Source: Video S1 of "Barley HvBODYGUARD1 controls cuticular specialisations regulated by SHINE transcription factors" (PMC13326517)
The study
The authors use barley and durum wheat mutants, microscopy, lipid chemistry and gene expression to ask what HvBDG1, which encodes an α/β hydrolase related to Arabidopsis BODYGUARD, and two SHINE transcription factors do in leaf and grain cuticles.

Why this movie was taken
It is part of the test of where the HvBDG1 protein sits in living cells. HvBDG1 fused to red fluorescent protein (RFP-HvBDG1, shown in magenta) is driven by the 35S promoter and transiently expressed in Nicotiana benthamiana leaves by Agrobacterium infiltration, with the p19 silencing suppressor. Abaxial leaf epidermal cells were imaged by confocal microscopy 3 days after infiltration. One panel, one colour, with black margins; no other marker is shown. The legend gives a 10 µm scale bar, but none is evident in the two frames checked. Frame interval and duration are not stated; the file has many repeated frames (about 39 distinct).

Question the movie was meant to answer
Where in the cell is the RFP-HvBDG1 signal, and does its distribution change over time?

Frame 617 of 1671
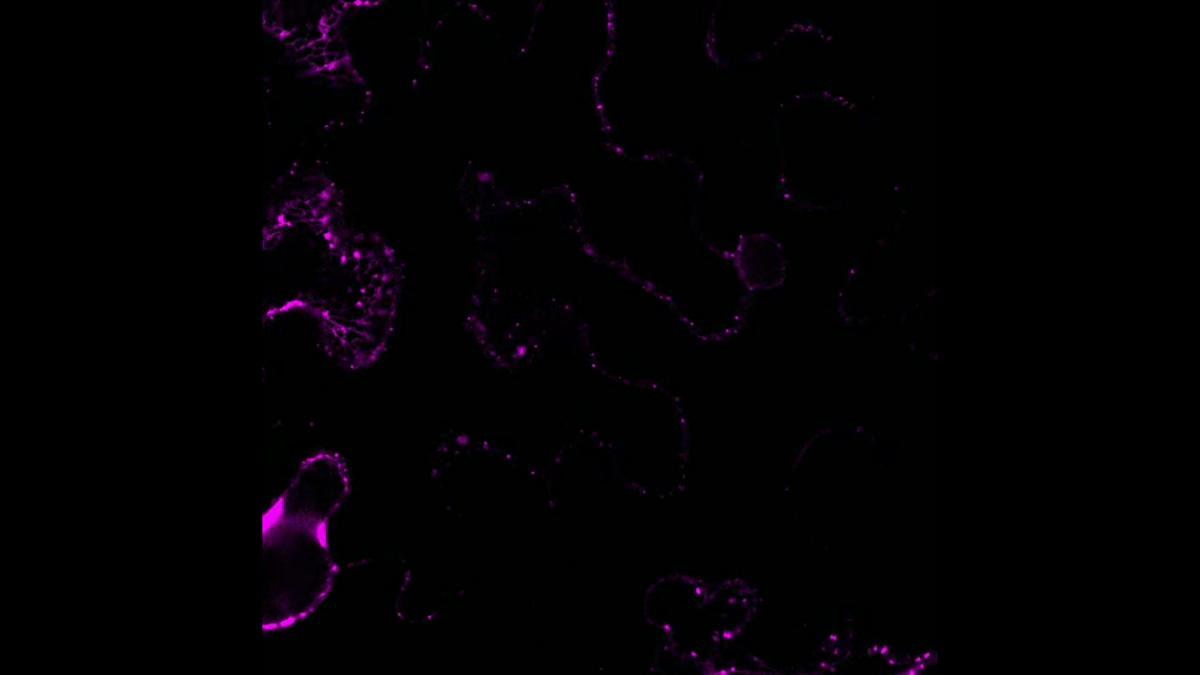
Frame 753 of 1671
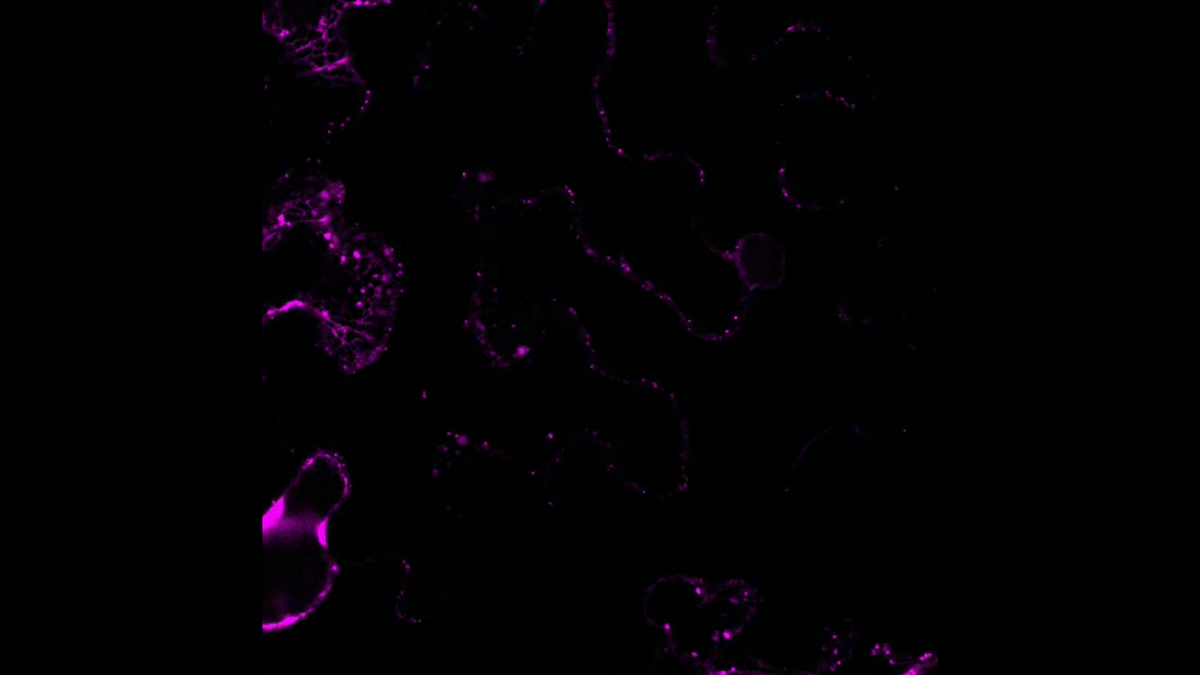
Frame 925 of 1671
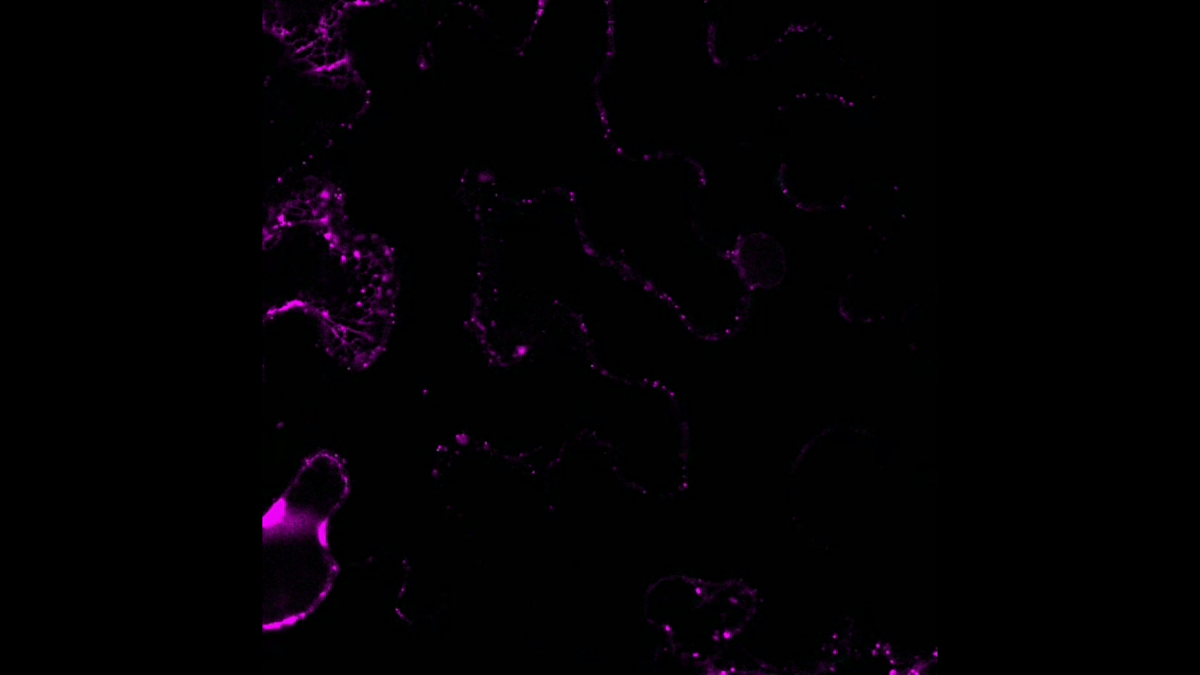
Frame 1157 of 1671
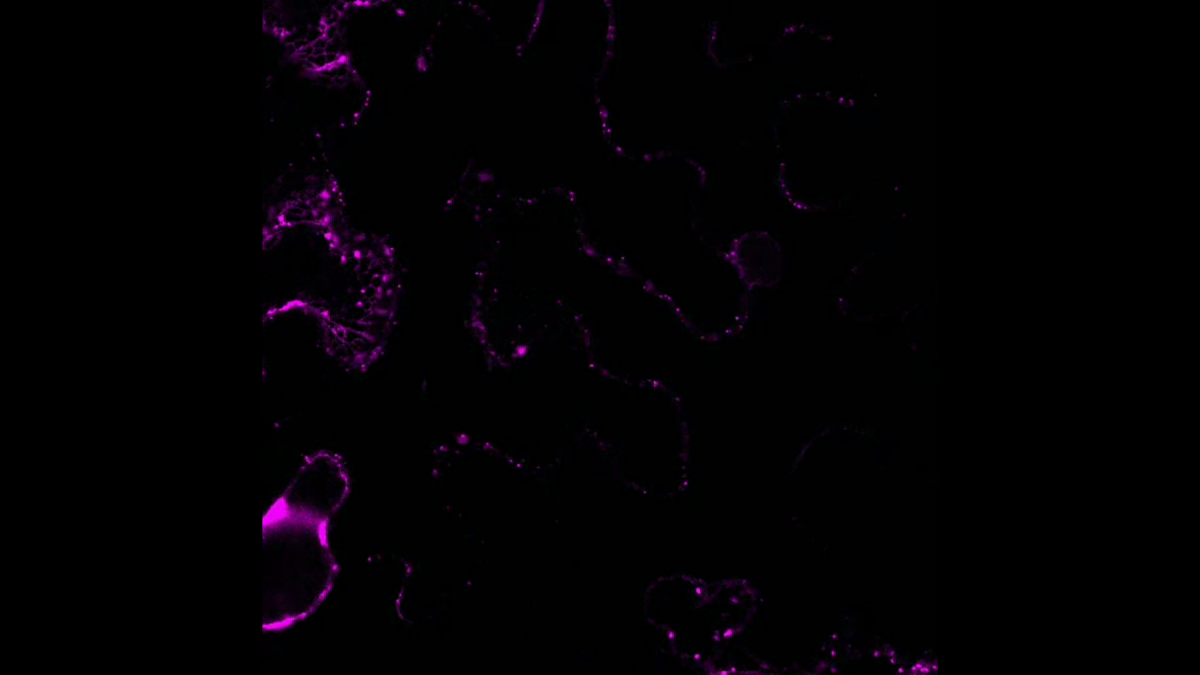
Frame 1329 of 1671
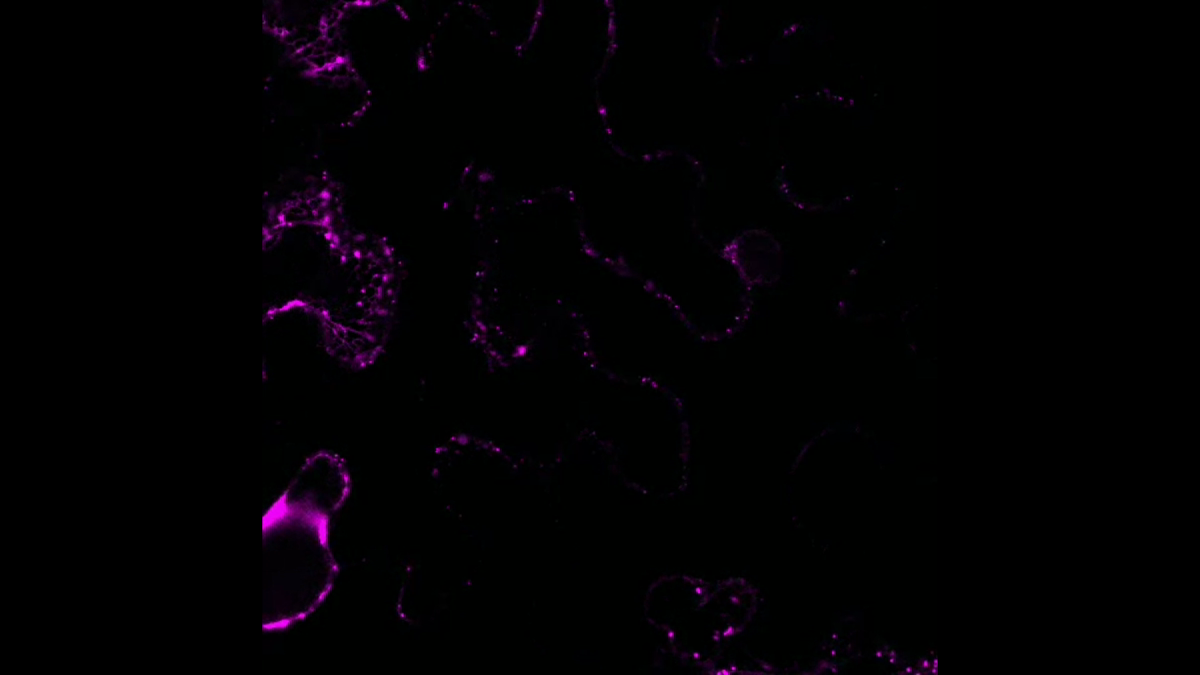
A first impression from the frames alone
Small punctum docks on an anchored body, which is then single and brighter: possible capture. Seen: a small punctum stands beside the large body at 647, is closer at 693 and touches it at 753 to 785. By 832 only one rounded spot is resolved. The body never shifts, and from about 1109 to 1617 it looks more compact and brighter than in frames 1 to 600. Earlier notes recorded the contact without fusion, and the brightening separately. The order of events suggests that the body grows by capturing mobile carriers. Inference: it could be a growing aggregate, a multivesicular or autophagic compartment, or an ER-anchored Golgi cluster. The punctum may also have left, or passed above or below the body, between sampled frames.

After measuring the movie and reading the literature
Small HvBDG1 dot joins a larger fixed body
In one leaf cell making the tagged barley protein HvBDG1, one small moving dot reached a larger fixed body and could no longer be seen separately, while the body gained about as much light as the dot had carried; this fits capture, but it is a single event in one plane and chance is not excluded.

HvBDG1 tagged with RFP marks the ER and mobile spherical bodies in Nicotiana benthamiana leaf cells. The first reader thought that one small punctum docked on a larger fixed body and was captured. Two limits come first: one plane and one colour cannot show fusion, and no second event was found.

The docking is real. In the 29 distinct images, a punctum hovers 13-16 px from the body, moves to 8.9 and then about 6 px, and is no longer resolved in image 14. No punctum is detected leaving on that side. The body hardly moves and keeps its width, so "more compact" is wrong.

The reader's proposed test, a step in body signal equal to the punctum's signal, is met in the main measurement. Against its earlier trend the body gains 1,485 units (95% 1,030-1,937); the free punctum carried 1,735, SD 498. Among all breakpoints the step is largest at contact, and the half facing away from the punctum gains too, so a spot merely parked on one side is less likely.

Several measurements go the other way. A Gaussian fit gives only a weak step and a wider box loses light. Contact-side signal returns from image 16 with a strand-like extension. Most important, other spots show rises this sharp often enough that one in 14 approaches would do so by chance with probability 0.17-0.24. That figure does not ask for the flux match, which makes chance less likely.

Capture is not shown to be general. It was seen in 1 of 14 candidate approaches in Video S1 and in 0 of 19 in S2, where the test is weak. Nor does it explain the body's growth: the body brightens steadily before and after contact, and the step is about 28% of the whole gain. Slow focal change or protein supply through the ER could explain the rest (inference); other static spots brighten or dim by similar amounts.

The paper reports mobile bodies that do not match the Golgi, Ara6 or Ara7 markers and shows larger ring-like bodies among small puncta. The passages I read do not mention merging or growth. In the same plant, overexpressed proteins form mobile ER-linked bodies that exchange contents and enlarge. This would be a new instance of a familiar kind of behaviour, possibly caused by overexpression.

Verdict: docking seen; retention at the body about 55%; true fusion about 25% and untested. Fast z-stacks with photoconvertible HvBDG1 would settle it.

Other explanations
1. Focus change or gradual protein gain made the body brighter, and the punctum left by chance. FOR: steady brightening before and after contact; other static spots change 0.7 to 1.7 fold (25th to 90th percentile) in both directions; a bright lobe at lower left changes shape (a check map); chance rate 0.17-0.24 for one such step among 14 approaches. The far half gaining as much as the contact half is also what a focus change would give. AGAINST: timing at contact, flux match, no step in eight chosen spots. Very likely explains the slow part; about 25% for the step.
2. The punctum left above or below the plane. FOR: bright established puncta vanish at 5% per image (75 of 1,470). AGAINST: does not by itself explain the gain. About 12%.
3. The punctum parked beside or over the body without joining. FOR: contact-side signal and a strand from image 16. AGAINST: the far half gains 870, not expected for a spot parked at one side. Counted within the 55%.
4. Compression or display artefact. FOR: web-video encoding. AGAINST: holds were averaged and peaks stay below 255 (about 246). About 8%.

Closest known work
Nearest opened: PMC4876836 (passages and part of Discussion). Same: overexpressed fusion proteins in N. benthamiana form mobile ER-linked bodies that exchange contents. Differs: exchange is shown by photoconversion through the ER, not by a punctum joining a body. Left as new: one HvBDG1 punctum whose disappearance at a fixed body coincides with a flux-matched gain.
PMC13326517 (source; passages and Fig. 2 opened): same protein and mobile bodies; no capture or growth in what I read.
PMC5425386 (passages opened): review; protein bodies grow over days as protein accumulates; no discrete capture in the passages read.
PMC3659085 (passages opened): mobile bodies of 0.5-2 um, larger ones with higher expression; my search words returned no coalescence passage.
PMC8335594 (passages opened): plant lipid bodies, oleosin said to prevent coalescence and fusion; a general precedent, not this protein.
PMC7125145 (search abstract only): mitochondrial fusion in tobacco epidermis; different organelle.

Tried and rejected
Greater compactness: rejected, width constant. Whole-field drift as cause: 0.6 px, smooth. Saturation: not reached. Step shared by eight chosen neighbours or bright spots: no, t -1.6 to 1.8. Growth explained wholly by capture: rejected, similar slopes before and after and a step of about 28% of the gain. Capture as a general pattern: not supported, 1 of 14 in S1 and 0 of 19 in S2; some large negative t values probably reflect a punctum or neighbour leaving the aperture (inference). Chance alone: not rejected, 0.17-0.24 for one such step among 14 approaches. Sizes in micrometres and speeds for S1: not given, no scale or frame interval. Literature searches found no matching event.

